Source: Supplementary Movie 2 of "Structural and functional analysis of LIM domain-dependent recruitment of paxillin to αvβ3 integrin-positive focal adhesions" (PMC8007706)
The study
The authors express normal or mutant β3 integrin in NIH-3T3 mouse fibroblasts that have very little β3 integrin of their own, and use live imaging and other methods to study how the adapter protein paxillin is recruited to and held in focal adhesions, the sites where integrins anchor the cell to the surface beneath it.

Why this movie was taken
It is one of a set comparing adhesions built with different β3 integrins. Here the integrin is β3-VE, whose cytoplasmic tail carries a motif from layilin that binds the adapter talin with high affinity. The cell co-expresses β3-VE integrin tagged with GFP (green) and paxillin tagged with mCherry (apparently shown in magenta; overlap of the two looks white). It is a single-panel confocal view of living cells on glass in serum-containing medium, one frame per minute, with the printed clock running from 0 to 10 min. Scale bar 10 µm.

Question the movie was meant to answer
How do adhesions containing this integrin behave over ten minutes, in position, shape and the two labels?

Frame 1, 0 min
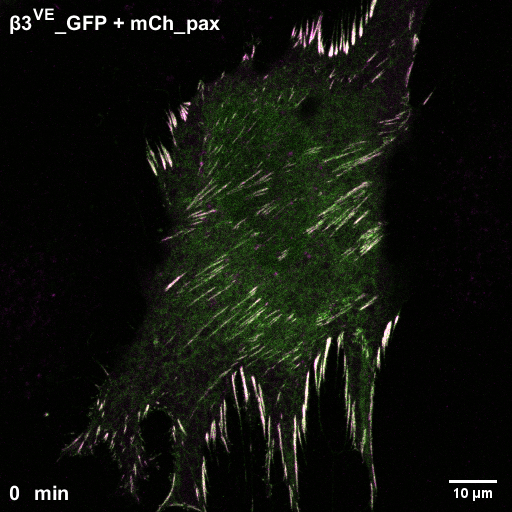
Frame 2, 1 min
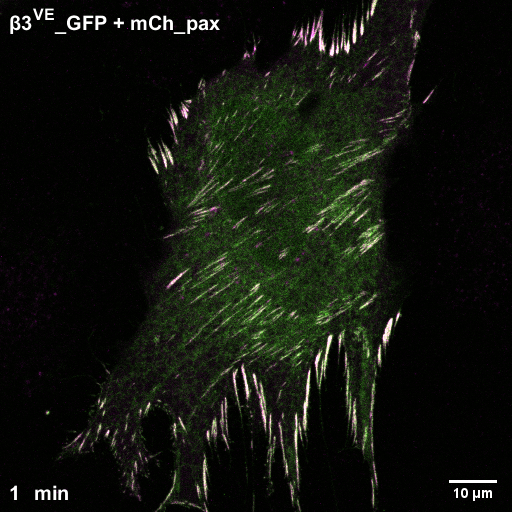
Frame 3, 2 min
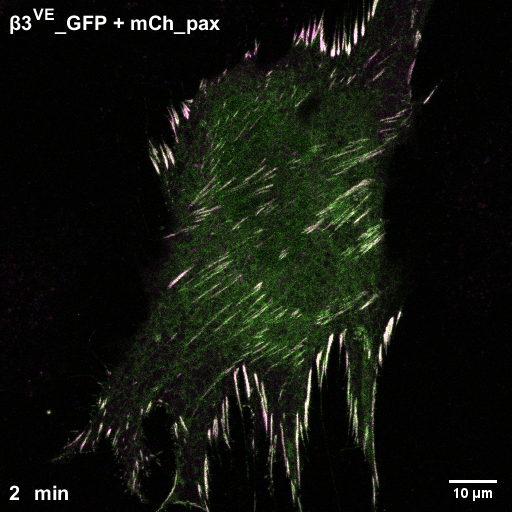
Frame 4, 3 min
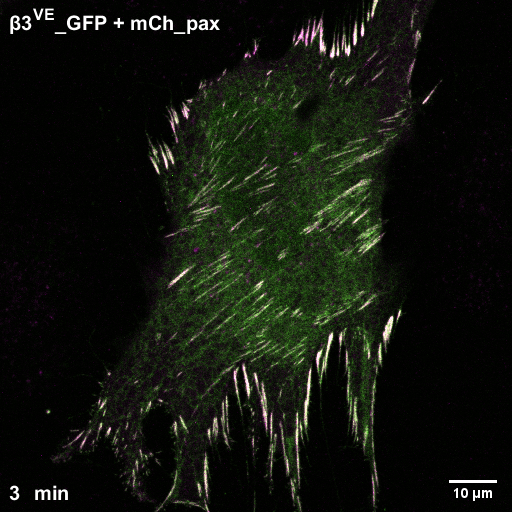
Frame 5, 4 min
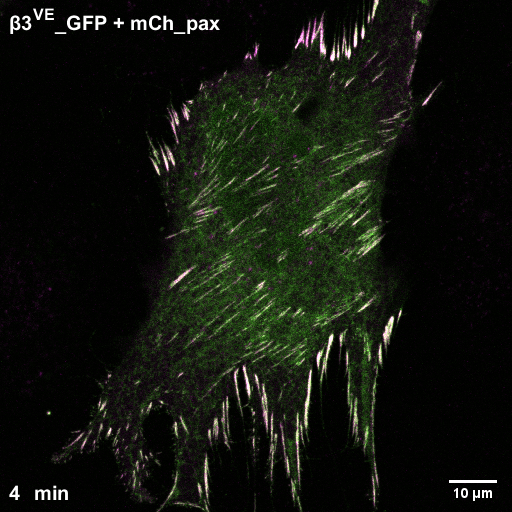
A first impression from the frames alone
A faint beaded thread outside the cell body fills with β3-VE and paxillin and becomes a continuous strand. The thread starts faint and beaded, briefly bridges toward an anchor tip (about 1-4 min), parts from it, and ends as an almost continuous strand with both labels. The β3-VE signal rises about fivefold. A retraction fibre left behind would normally be expected to keep or lose its integrin. Progressive filling suggests that integrin and paxillin are delivered or captured there, possibly as discrete clusters that coalesce into a linear adhesion. The filling is seen; the source (lateral diffusion along the membrane, vesicle delivery, or the thread settling onto the glass) is inference.

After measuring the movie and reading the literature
Cell edge turns a thin fibre into adhesion
In one cell, a faint beaded fibre filled with integrin and paxillin over ten minutes along a stretch that a thin sheet of the cell had partly reached, which resembles a known kind of adhesion growth, although a count of other fibres shows that such contact is usually not enough.

Two limits come first. Nothing in these movies marks the membrane or its height, so whether the cell edge causes the filling cannot be tested. And the full event, beads becoming a line, was seen in one thread of one cell, and in 0 of the 3 other movies.

Cells hold the glass through integrin adhesions, and thin fibres often lie beyond their edges. The first reader saw one fibre turn from faint beads into a bright strand. That is real: integrin rises about sixfold and paxillin about eightfold, and gaps close. Nearby anchors dim, and the distal part of the same fibre and two other bare fibres stay flat, so focus, gain and drift do not explain it.

The setting was misread. Brightening the faint cytoplasmic signal shows a thin sheet of cell appearing in the notch within the first minute and stopping at the upper thread. That stretch then lies at the cell edge. Beads move inward at about 0.23 um/min, like ordinary adhesions here. At a second site in this cell, 3 of 3 faint fibres chosen by eye gained a dual-label spot as a sheet came near.

Several results weaken a causal link. The lower bead was present before the sheet. Beside one stretch the sheet signal later faded while the thread kept filling. In the wild-type movie a fibre filled from an anchor tip with no visible sheet. In a census of fibres, at least twofold filling in both labels occurred in 4 of 22 segments with newly rising nearby signal, 1 of 70 already beside signal, and 3 of 79 with none, one of those three being printed text and another lying on the second-site fibre. So filling may be commoner near a returning edge, but contact is usually not enough. An earlier census missed the thread itself and is not relied on.

I put about 60% on the edge helping seeds on a fibre to grow and join, 25% on growth along the fibre independent of the sheet, and 14% on settling into focus. The supply route is unknown.

The source paper uses this movie for sliding and does not report the event in Figs 1-2, the supplementary text, Supplementary Fig. 3 or the review-file passages read. A 2014 study from a shared laboratory showed beta3 adhesions on filopodia brightening when a lamellipodium reaches and pauses at them. What is left is a modest example: an already spread cell, a pre-existing fibre, beta3-VE, and several beads joining.

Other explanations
1. The adhesion seeds grow along the fibre on their own, with material arriving along the fibre or from an anchor, and the sheet is coincidental or a consequence (about 25%). For: seed at 0 min without cytoplasm; filling continues where sheet signal falls; Movie 1 fibre fills from an anchor tip without a visible sheet. Against: distal part of the same fibre and two other bare fibres stay flat; segments with no nearby signal rarely fill (3 of 79, two of them not valid counterexamples). Transport is not visible at one frame per minute.

2. Fibre or sheet settling into the focal section, no real increase in density (about 14%). For: abrupt sheet appearance. Against: the thread rises for 8-9 min after the sheet plateaus and beads persist and slide. The red/green argument is weak because the thread was already at 0.87 at 0 min. Not excluded without a membrane or height measurement.

3. Global focus, gain, drift or registration artefact (under 1%): anchors dim while the thread brightens.

4. Migrasome-like swelling (under 1%): beads elongate into a thin paxillin-positive line.

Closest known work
PMC4167701 (Hu, Wehrle-Haller, Vogel 2014; opened). Same: beta3-integrin-EGFP fibroblasts; an adhesion on a thin protrusion elongates and its beta3 intensity rises when an advancing, then pausing lamellipodium contacts it; new clusters merge from the side; some adhesions fail to mature, so contact alone is not enough there either. It cites paxillin recruitment to filopodia coinciding with lamellipodium advance (cited work not opened). Differs: freshly spreading cells, new filopodia, wild-type beta3. Left as new: one already spread cell, a pre-existing fibre of unknown origin, beta3-VE with paxillin imaged together, several beads joining into one line.

PMC7614879 (opened): says daughter cells respread along retraction fibres after mitosis; no beta3 or paxillin build-up in the passages read.

PMC6345628 (abstract only): maps adhesion proteins to filopodial tips and shafts.

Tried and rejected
Focus, gain, bleaching and drift: cannot make this local rise. Order of labels: no lag resolved at 1 min. Search for newly bright structures: found the thread but missed the second site, and its thresholds gave no hits in Movie 4, uninformative. First fibre census failed its positive control because it missed the thread. Relaxed census found the thread, but showed that most fibre segments with newly rising nearby signal do not fill (18 of 22), so my earlier wording, filling 'only' where the sheet reaches, is withdrawn. A further growing line in the main movie (90, 433) was already a bright adhesion at 0 min and was not counted as a repeat.

